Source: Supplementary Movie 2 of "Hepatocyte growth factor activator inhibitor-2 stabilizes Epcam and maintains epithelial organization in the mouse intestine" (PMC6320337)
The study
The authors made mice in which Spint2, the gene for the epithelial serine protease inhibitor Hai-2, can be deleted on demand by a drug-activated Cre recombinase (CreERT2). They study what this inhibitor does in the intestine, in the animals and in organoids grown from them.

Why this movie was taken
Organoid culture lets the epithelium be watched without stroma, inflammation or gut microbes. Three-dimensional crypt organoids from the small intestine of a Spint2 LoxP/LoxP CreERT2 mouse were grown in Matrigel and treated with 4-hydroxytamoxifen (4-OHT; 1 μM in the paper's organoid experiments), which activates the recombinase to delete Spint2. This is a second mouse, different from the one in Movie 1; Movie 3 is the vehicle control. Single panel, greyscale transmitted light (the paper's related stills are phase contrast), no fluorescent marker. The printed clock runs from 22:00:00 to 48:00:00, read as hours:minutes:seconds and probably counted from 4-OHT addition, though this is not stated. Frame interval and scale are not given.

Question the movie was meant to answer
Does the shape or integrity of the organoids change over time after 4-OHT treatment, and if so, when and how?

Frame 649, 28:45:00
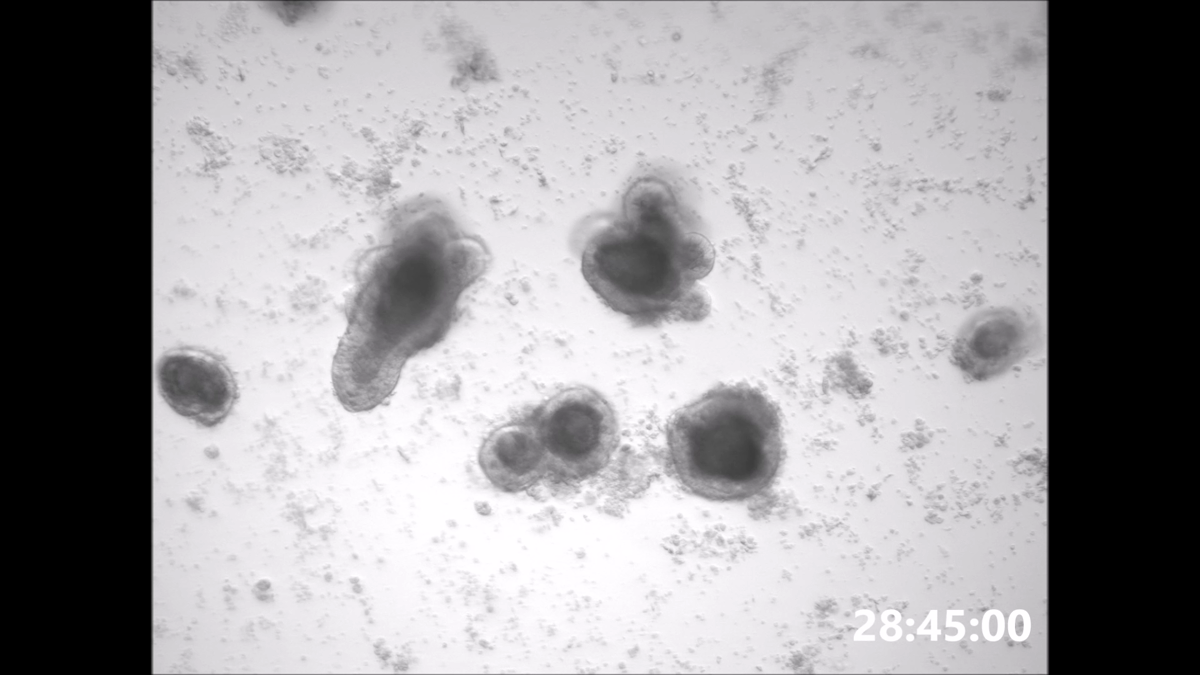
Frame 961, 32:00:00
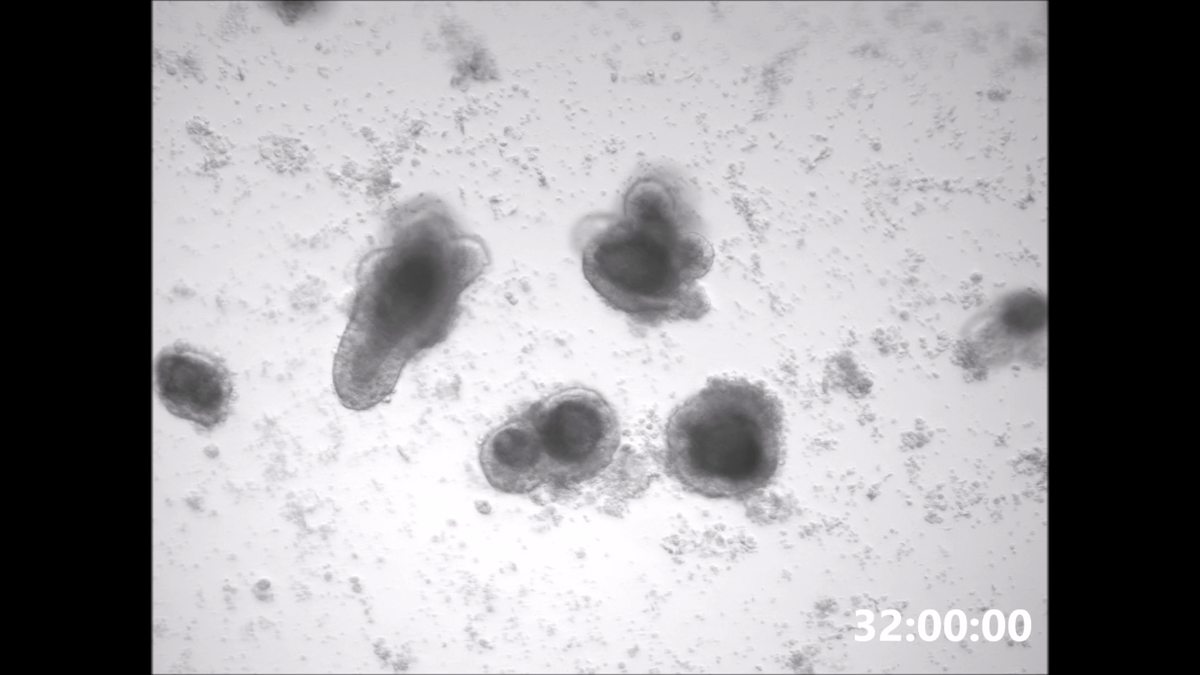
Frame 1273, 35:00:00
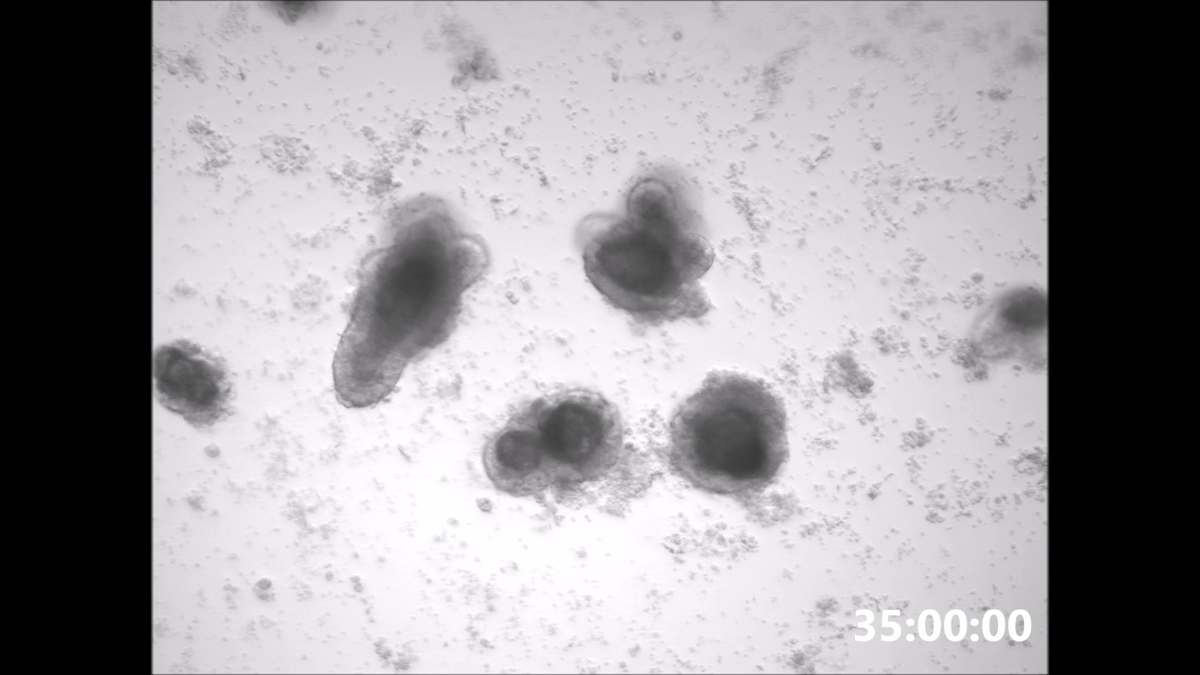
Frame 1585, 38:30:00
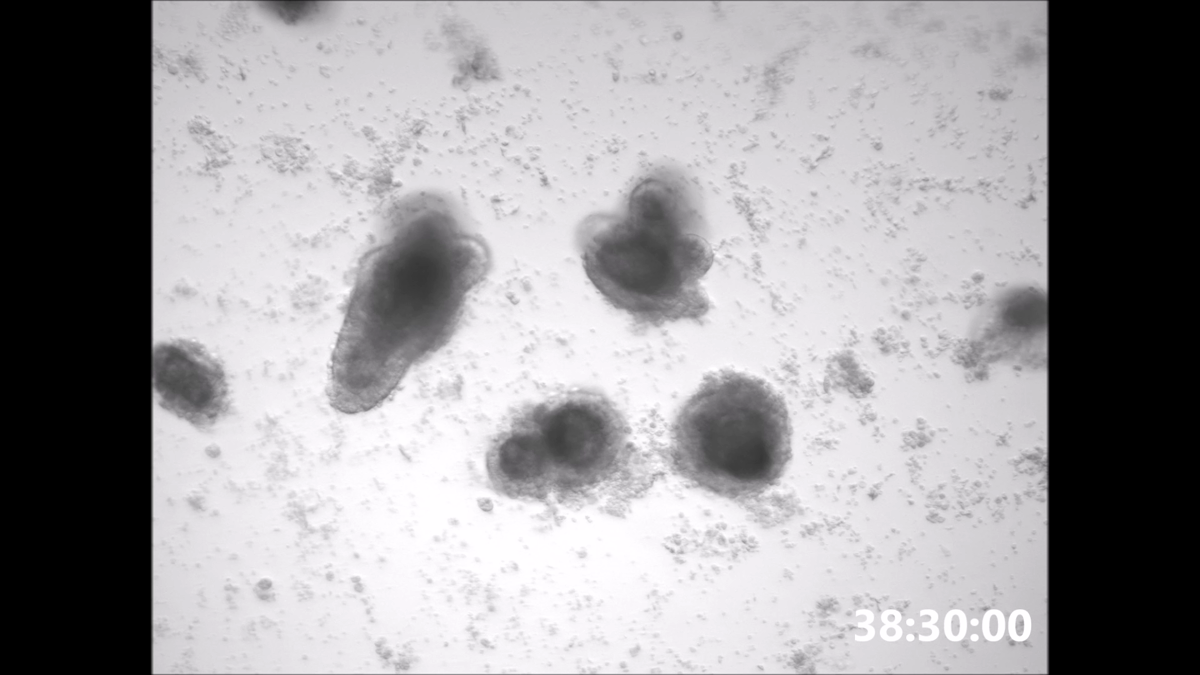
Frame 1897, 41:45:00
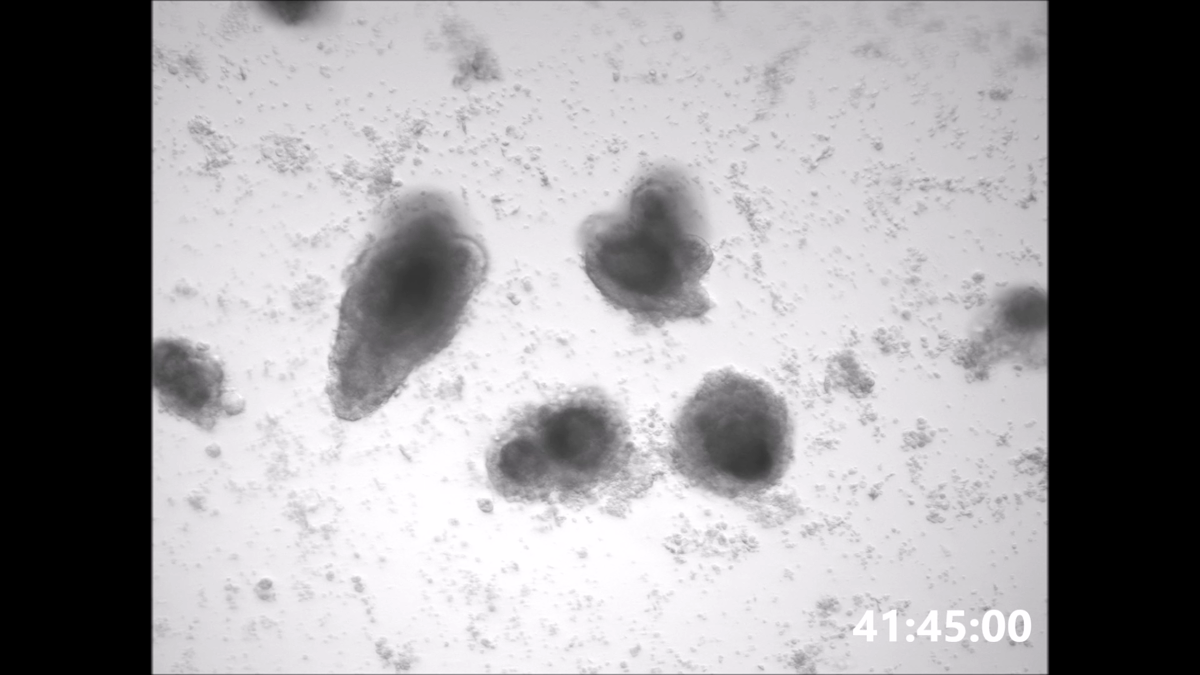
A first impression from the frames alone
Contents compact into a cap at one pole, opposite the loosened cells, as if slowly extruded. Frames: the fringe starts on the upper margin. Over more than ten hours the densest core moves to the opposite lower flank and shrinks from a broad dark mass to a small, sharply bounded dark body. The former centre turns paler and lumpy. Late on, little or no pale wall can be traced between this body and the outside, although a pale rim was there at 28:45. Inference: loosened cells on one side may contract or pile up and squeeze the contents against the part of the wall that still holds. Alternatively, the core may be leaving through that wall. Simple lumen swelling should keep the contents central. This polarity of failure is not predicted by protease-weakened junctions alone.

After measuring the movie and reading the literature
Dying gut organoids lose contents on one side
In one mini-gut lacking the protease inhibitor Hai-2, the dark contents became slightly off-centre and denser at one flank but did not visibly leave; in 6 of 10 measurable treated mini-guts, but 0 of 7 untreated ones, the contents moved a long way to one side, which fits the rupture the paper already reports.

After Spint2 deletion, gut organoids lose the smooth pale wall around their dark plug of shed cells. The first reader saw the plug of one rounded organoid gather into a cap at the lower flank, opposite a loosened fringe, and suggested it was squeezed out.

The evidence against comes first. That organoid's core shifts 0.35 of its radius (0.28 after drift correction), and a vehicle-treated one reaches 0.32, so alone it shows nothing beyond control. The dense mass does not shrink, the old centre does not pale after 28:45, the outer boundary beside the cap is static, and the outline gain is about 70° from the core's movement, not opposed. The tests the squeezing idea needs, depth stacks, a lumen dye and myosin inhibition, cannot be run on these files.

Part of the observation holds. The darkest region goes from 0.24 to 0.48 of the radius off-centre, helped by the outline growing upward. The cap darkens, the left core pales, and the zone beside the cap thins from 25 to 15 px. A debris patch appears outside that wall between about 26:15 and 28:45. Focus is steady after frame 400.

One-sided core movement is real in other organoids. Net displacement exceeds 0.8 radius in 6 of 10 measurable treated organoids (4 of 4 in Movie 1, 2 of 6 in Movie 2) and 0 of 7 vehicle organoids. In 2 of 10, both small, it is abrupt: a Movie 1 cyst in one 15-minute step and the Movie 2 right-edge organoid in about an hour, leaving a pale shell. The threshold was chosen afterwards, there is only one control movie, one of the six has an imperfect mask, and three Movie 2 organoids hardly move their cores. A vehicle bud core also moves as lumens merge.

The best reading is uneven wall failure around an already eccentric plug. The paper reports rupture, cites these movies and shows luminal material exposed through a local breach. The nearest outside paper, on EpCAM-deleted organoids, finds apoptotic cells outside, raised myosin phosphorylation and improvement with ROCK inhibitors. Contraction is therefore possible but untested here. What is left as new is narrow: the plug can leave on one side, as one body, sometimes within an hour. The flagged organoid is not a clear example.

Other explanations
1. Contraction squeezing contents away from the fringe (first reader). For: one-sided displacement in 6 of 10 treated organoids; abrupt events of at least 1 R within an hour in 2 of 10 (Movie 1 cyst, 25 px in one 15-min step at frame 361; Movie 2 right-edge organoid, 14, 12 and 14 px in successive steps, frames 746-796), 0 of 7 vehicle. EpCAM loss raises myosin light-chain phosphorylation in organoids. Against: 3 of 6 Movie 2 organoids (heart, long, pair) barely move their core (0.02-0.09 R), and the flagged one has no boundary advance, no shrinkage and no opposed fringe. No force readout. About 15% for this organoid, about 30% as part cause of the abrupt events.

2. Overlapping bud, fold or thicker out-of-plane tissue. For: a dark lower-right corner exists at frame 26; darkening with little movement. Against: gradual shift and left-side paling. About 15%.

3. Focus, illumination or drift. Drift explains roughly a quarter of the raw x shift; otherwise focus is stable and background constant. About 5% as sole cause. For the abrupt events, the ejected mass moves partly out of focus, so motion in z is not measured.

4. Lumen remodelling not specific to Spint2 loss. For: vehicle 'big' reaches a similar offset as a bud merges, and in vehicle 'low' a bud's core visibly moves up and joins the main lumen, a movement the darkest-15% metric misses. Against: control walls stay traceable and no core leaves a shell. It remains a live rival for the flagged organoid.

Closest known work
PMC6320337 (opened, source; nearest): same organoids; reports rupture and shows a local breach; polarity and abruptness not described.

PMC7912093 (opened, keyword passages; nearest outside the source): EpCAM-deleted mouse organoids have cleaved-caspase-3/TUNEL-positive cells outside rather than in the lumen, improved integrity with ROCK inhibitors, raised myosin light-chain phosphorylation. Same: dead material outside after loss of EpCAM function. Differs: EpCAM rather than Spint2; no one-sided core displacement in the passages read.

PMC5241865 (opened, keyword passages): EpCAM-silenced Caco2 redistributes actomyosin and tears adhesions, with multilumenal or inverted cysts; no content ejection in the passages read.

PMC10482385 (opened, keyword passages): HAI-2-deficient mice; EpCAM cleavage is not decisive for intestinal failure; no organoid ejection in the passages read.

Left as new: only the one-sided, sometimes abrupt movement of the plug as a single body.

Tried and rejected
Slow extrusion through the lower-right wall in the flagged organoid: no support in the imaged plane. Core shrinkage and paling of the old centre after 28:45: rejected. Vector test of opposition: in five displaced organoids (Movie 2 left and right edge; Movie 1 left, right, cyst) core movement and outline gain point the same way within 0-18°, because the core carries the outline with it, so it does not support squeezing. A darkness-based core-fringe angle was rejected as circular. First Movie 3 core displacements were discarded for a false 26 px drift; other boxes give 0-6 px.

Count caveats: threshold set after the fact; not drift-corrected (drift 0-6 px in the boxes used); organoids pooled from two treated movies and one control, so N of movies is 2 against 1. Four objects excluded as cropped, tiny or badly out of focus (Movie 1 topcyst, topcyst2, topleft; Movie 3 tl); topleft (0.28 R), if counted, makes it 6 of 11. Movie 1 'cen' (1.30 R) has a mask that touches an out-of-focus neighbour; without it, 5 of 9. The left- and right-edge organoids run against the frame edge. Vehicle 'sat' shows a 0.55 R one-hour jump with net 0.04 R, probably a tracking jump.

